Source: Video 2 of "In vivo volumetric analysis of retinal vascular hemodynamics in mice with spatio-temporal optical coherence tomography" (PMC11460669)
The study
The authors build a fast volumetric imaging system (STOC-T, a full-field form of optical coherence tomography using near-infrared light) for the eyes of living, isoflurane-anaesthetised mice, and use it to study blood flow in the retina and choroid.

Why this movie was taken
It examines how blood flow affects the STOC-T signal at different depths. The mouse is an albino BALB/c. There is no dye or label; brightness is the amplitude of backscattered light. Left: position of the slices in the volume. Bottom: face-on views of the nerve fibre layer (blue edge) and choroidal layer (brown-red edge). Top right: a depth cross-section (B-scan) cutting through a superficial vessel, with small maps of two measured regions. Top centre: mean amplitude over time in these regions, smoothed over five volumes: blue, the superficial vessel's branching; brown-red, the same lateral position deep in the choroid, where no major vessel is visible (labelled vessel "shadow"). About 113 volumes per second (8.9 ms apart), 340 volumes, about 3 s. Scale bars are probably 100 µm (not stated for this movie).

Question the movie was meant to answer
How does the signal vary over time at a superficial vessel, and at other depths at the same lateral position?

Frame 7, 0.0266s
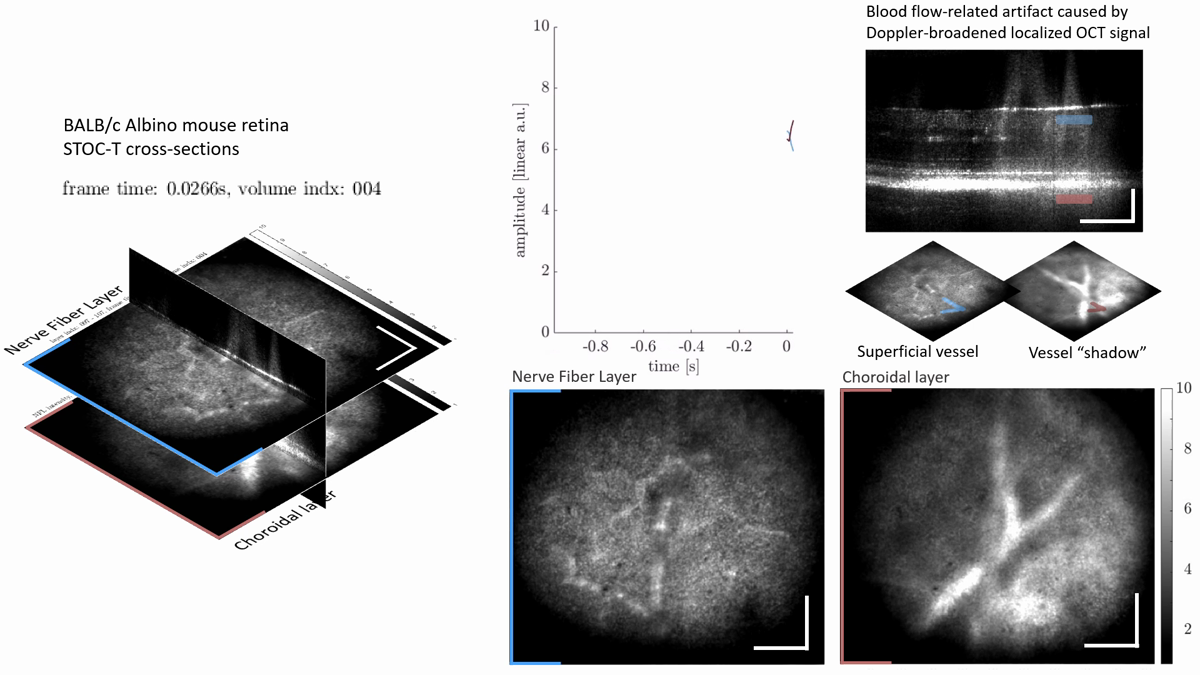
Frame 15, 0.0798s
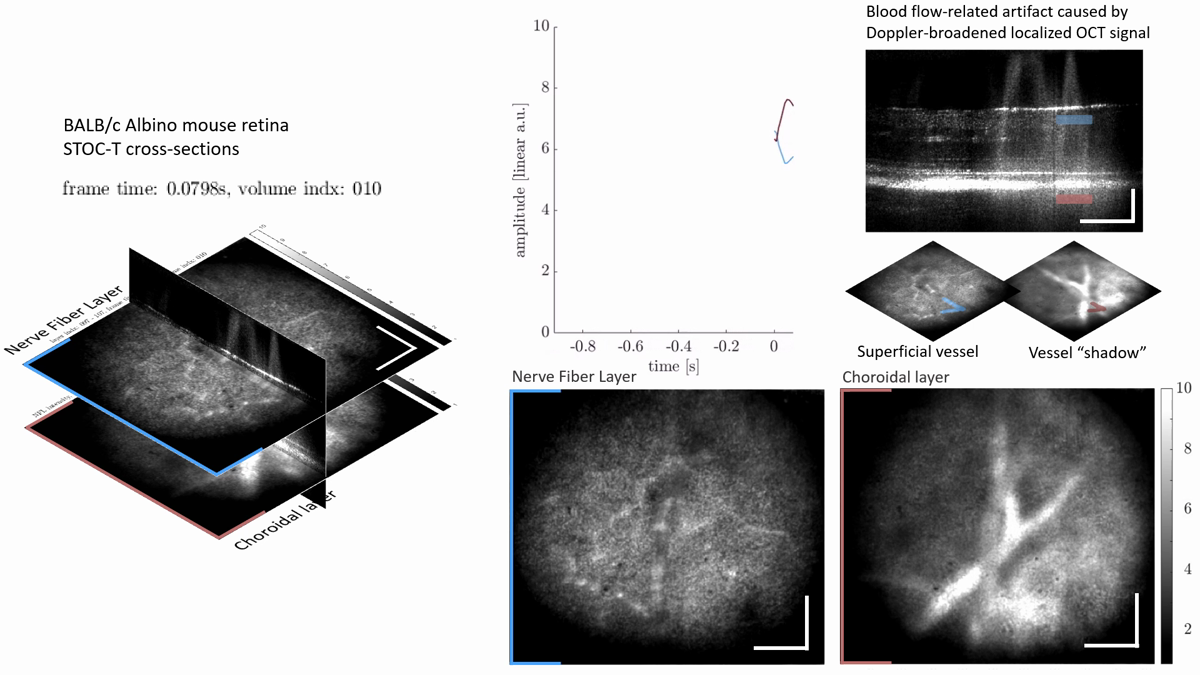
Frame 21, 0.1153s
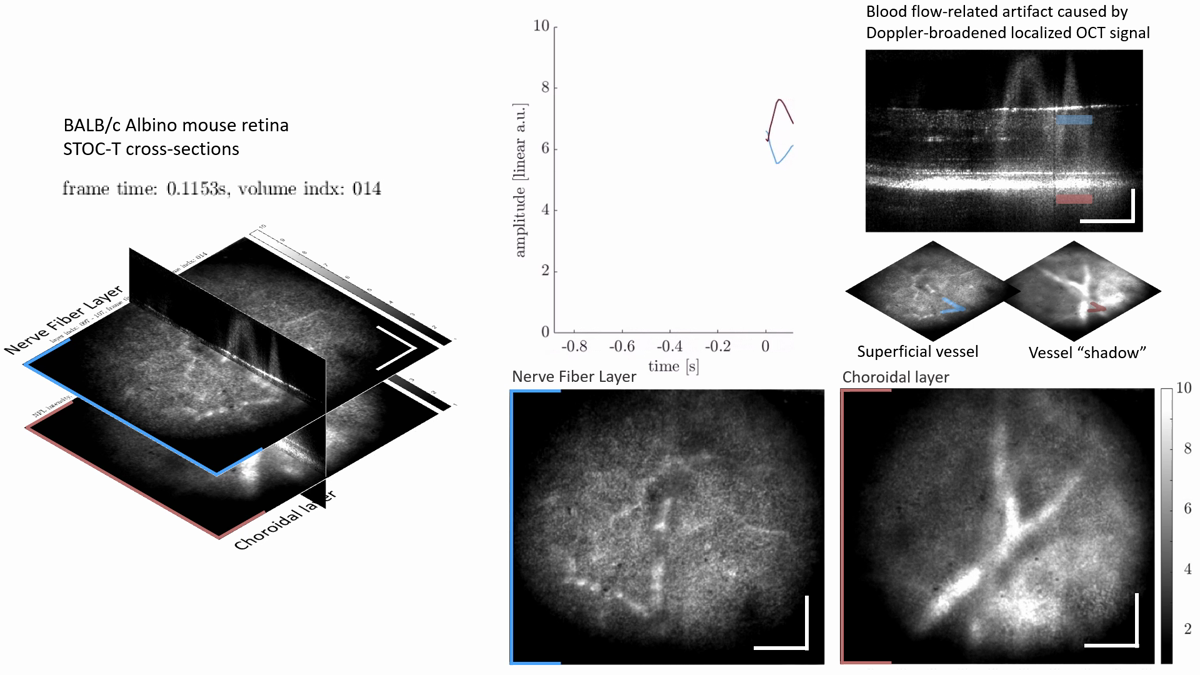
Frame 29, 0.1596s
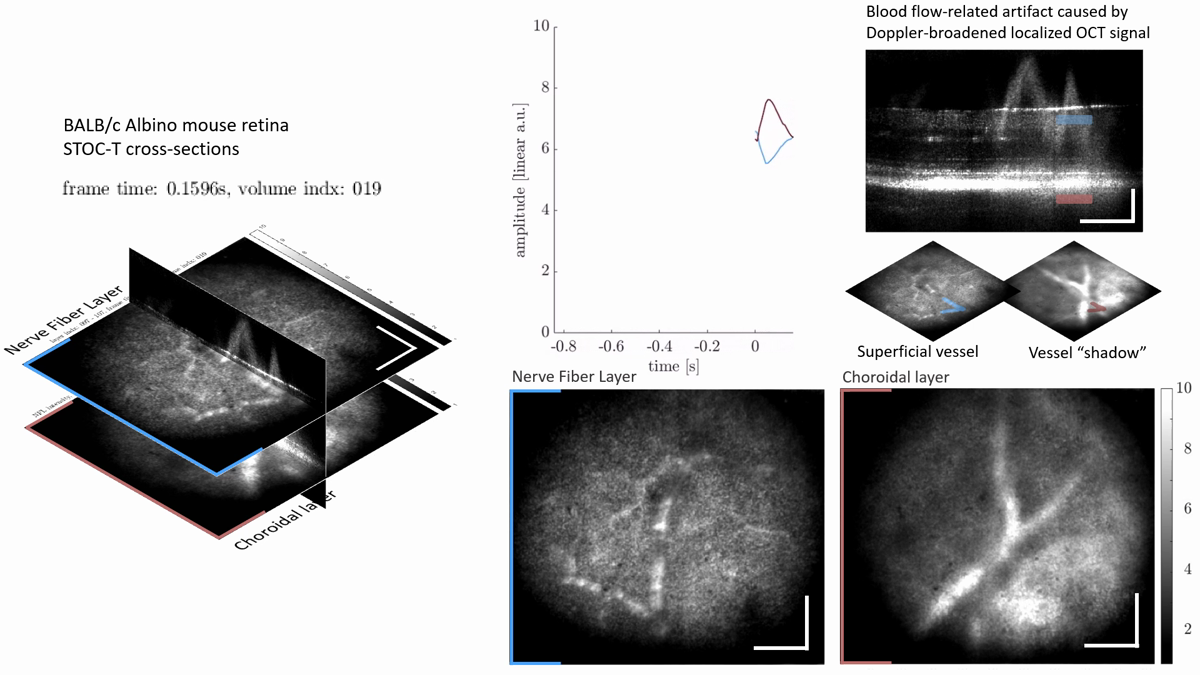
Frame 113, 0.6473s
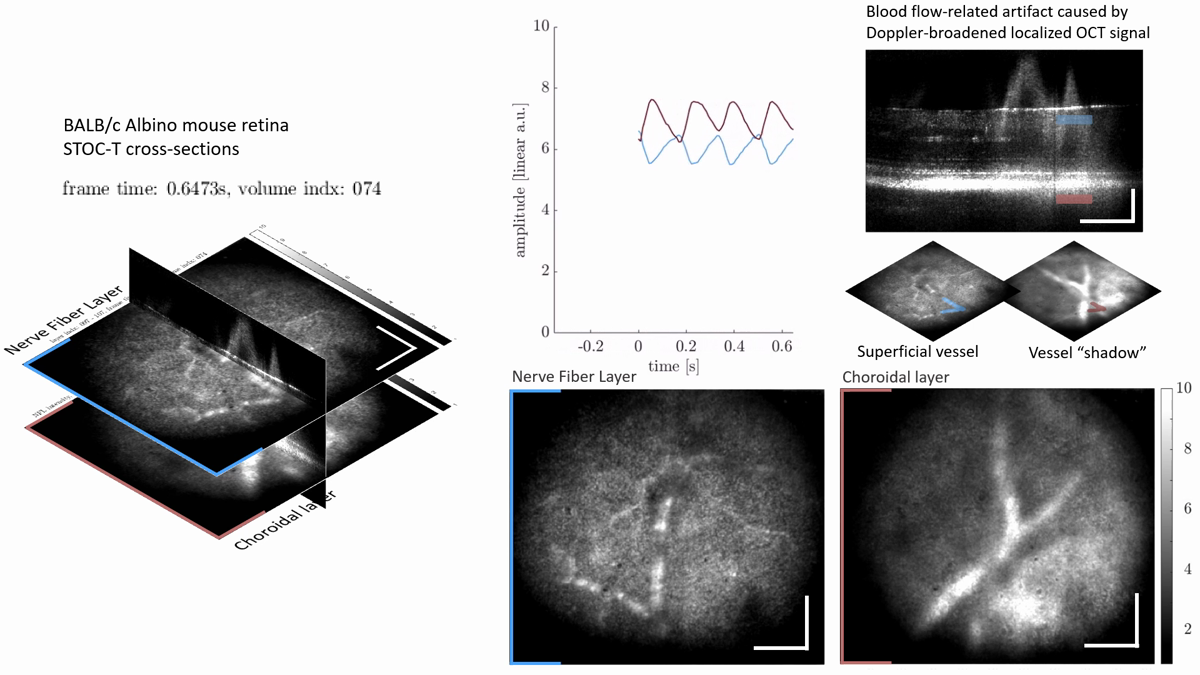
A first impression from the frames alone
The choroid may gain more signal than the vessel loses, so the bright outer band could be a second source of the misplaced light. In the first beat the superficial region falls by about 0.9 (6.4 to 5.5), while the choroidal region rises by about 1.2 to 1.3 (to about 7.6). The summary also reports that outer retina and choroid brighten by about a third while the strongly scattering band between them dims slightly. Light that crosses the moving blood, reflects from that band and crosses back would also be Doppler-broadened. A few per cent lost from so bright a layer could raise the dim layers on both sides. The deep pulse may therefore be partly light forward-scattered by blood and returned by the band, not only backscatter from red cells. Amplitudes need not be conserved, the band may be clipped in the display, and a real choroidal pulse could add signal.

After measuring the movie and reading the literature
Bright layer under vessels may feed false pulse
In one mouse, at every heartbeat the bright layer at the back of the retina dims beneath a blood vessel while the dim layers above and below it brighten, so part of the false deep pulse is probably light that crossed the moving blood and bounced off that layer.

The source paper explains this movie's deep pulse as the superficial vessel's own signal. Faster blood in systole broadens it by Doppler shifts during the slow wavelength sweep, so it smears above and below the vessel. The first reader proposed a second source: light that crosses the blood and is returned by the bright outer band.

Two limits come first. The deciding test needs unclipped complex data, which the movie does not contain. And three checks did not help the idea: the thin IS/OS line does not lose contrast, across columns the gain follows vessel loss better than band loss, and beat by beat the two cannot be separated.

The observation itself holds. The choroidal curve rises more than the vessel curve falls in 14 of 17 beats, by a ratio of 1.21 +/- 0.26. That excess proves little, because signals sampled at two depths need not balance.

The cross-section is more telling. After removing duplicate frames I compared systole with diastole at every depth. Beneath the vessels the layer above the band brightens by 32%, the choroid brightens by 34%, and the band's weakly clipped upper flank dims by 13%, each in 16 of 16 beats. Band pixels that never clip also lose 10%. The gain-loss-gain pattern appears in 33 of 34 column groups under the vessels and 1 of 35 away from them, though clipping handicaps that control. Weak gains remain off the vessels, so a small true choroidal pulse is not excluded.

A tail from the vessel alone should weaken with distance and leave the band undimmed. Instead the gain grows towards the band. The vitreous shows the vessel's own tail with nothing behind it; mirrored downwards, it falls short of the measured gain in 16 of 16 beats for every vessel depth tried. An uneven tail could explain that excess, but not the band's loss. Dilation or absorption would also dim the IS/OS line, which is unchanged. The choroidal pulse traces the retinal tree, but 1.4-1.9 times wider.

I infer that the band probably contributes (about 65%), together with vessel backscatter, which certainly acts. The pattern is seen; forward scattering as its cause is untested. It rests on two neighbouring vessels in one B-scan of one albino mouse, and no other movie can test it. Reviews already say that light passing through a vessel and returned by the RPE carries false flow. What may be new is its displacement to both sides of the band with each beat. This is a caution for reading choroidal pulses, not new biology.

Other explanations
A. Vessel backscatter alone (source paper), about 20%. It certainly acts: vitreous gains above the vessels have no other evident source. For it: lateral scaling with vessel loss and the unchanged IS/OS line. Against: no band loss is predicted, and the lower gain exceeds the mirrored upper one in 16/16 beats. An asymmetric tail could explain the excess, but not the loss in the band.
B. Multiple scattering inside blood with delayed paths (OCTA tail), about 5% as main cause. Gives a tail below only and no band loss; may add to it.
C. Systolic dilation, absorption or lensing, about 4%. Would dim the IS/OS line too (0% change) and would not brighten both sides.
D. True choroidal or choriocapillaris pulse, about 4% as main cause. The weak, consistent off-vessel gains, and brightening edges of large choroidal vessels, allow a small share; but the strong effect traces the retinal tree.
E. Axial motion or per-volume scaling, about 2%. Shifts are 0.1-0.5 pixel and differ in sign between layers; off-vessel columns should follow and hardly do.

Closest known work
Nearest: PMC8126744 (OCTA artefact review; opened, passages read). Same: light transmitted through a vessel and reflected from the RPE carries false flow. Differs: false flow at the reflector's own depth in OCTA; in those passages no spreading to either side and no cardiac-phase loss and gain. What is left as new is that displacement about the band in slow-sweep full-field OCT.
PMC11460669 (source; opened): same movie and broadening artefact, vessel as only source.
PMC8785979 (opened, passages): vessel tails from lengthened multiply scattered paths, below the vessel only.
PMC10708777 (opened, passages): tails from varying transmittance above, scaled to deeper reflectivity; no Doppler spreading.
PMC13210890 (opened, passages): Doppler broadening in STOC-T used for flow; no band source in those passages.
PMC11160951 (not opened; search opening only): time-resolved structural OCT of retinal flow.

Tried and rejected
Thin-line contrast as a marker of double-pass loss: not supportive. Lateral scaling with band loss: weaker than with vessel loss. Beat-by-beat scaling: does not separate the sources. Off-vessel band core as control: not available, 99% clipped. Right margin (x = 1092-1125): only 5 of 11 column groups show the pattern, and near x = 1090-1100 the layer above the band dims while the choroid still gains. Mean drift: both plotted curves fall by about 0.2 per second, cause not examined. Rows under coloured overlays or the scale bar were avoided in the 16-beat figures for band and outer layers; the vessel-depth figure uses columns beside the overlay. The mirror test stopped in a check on a script error and was completed in checks.

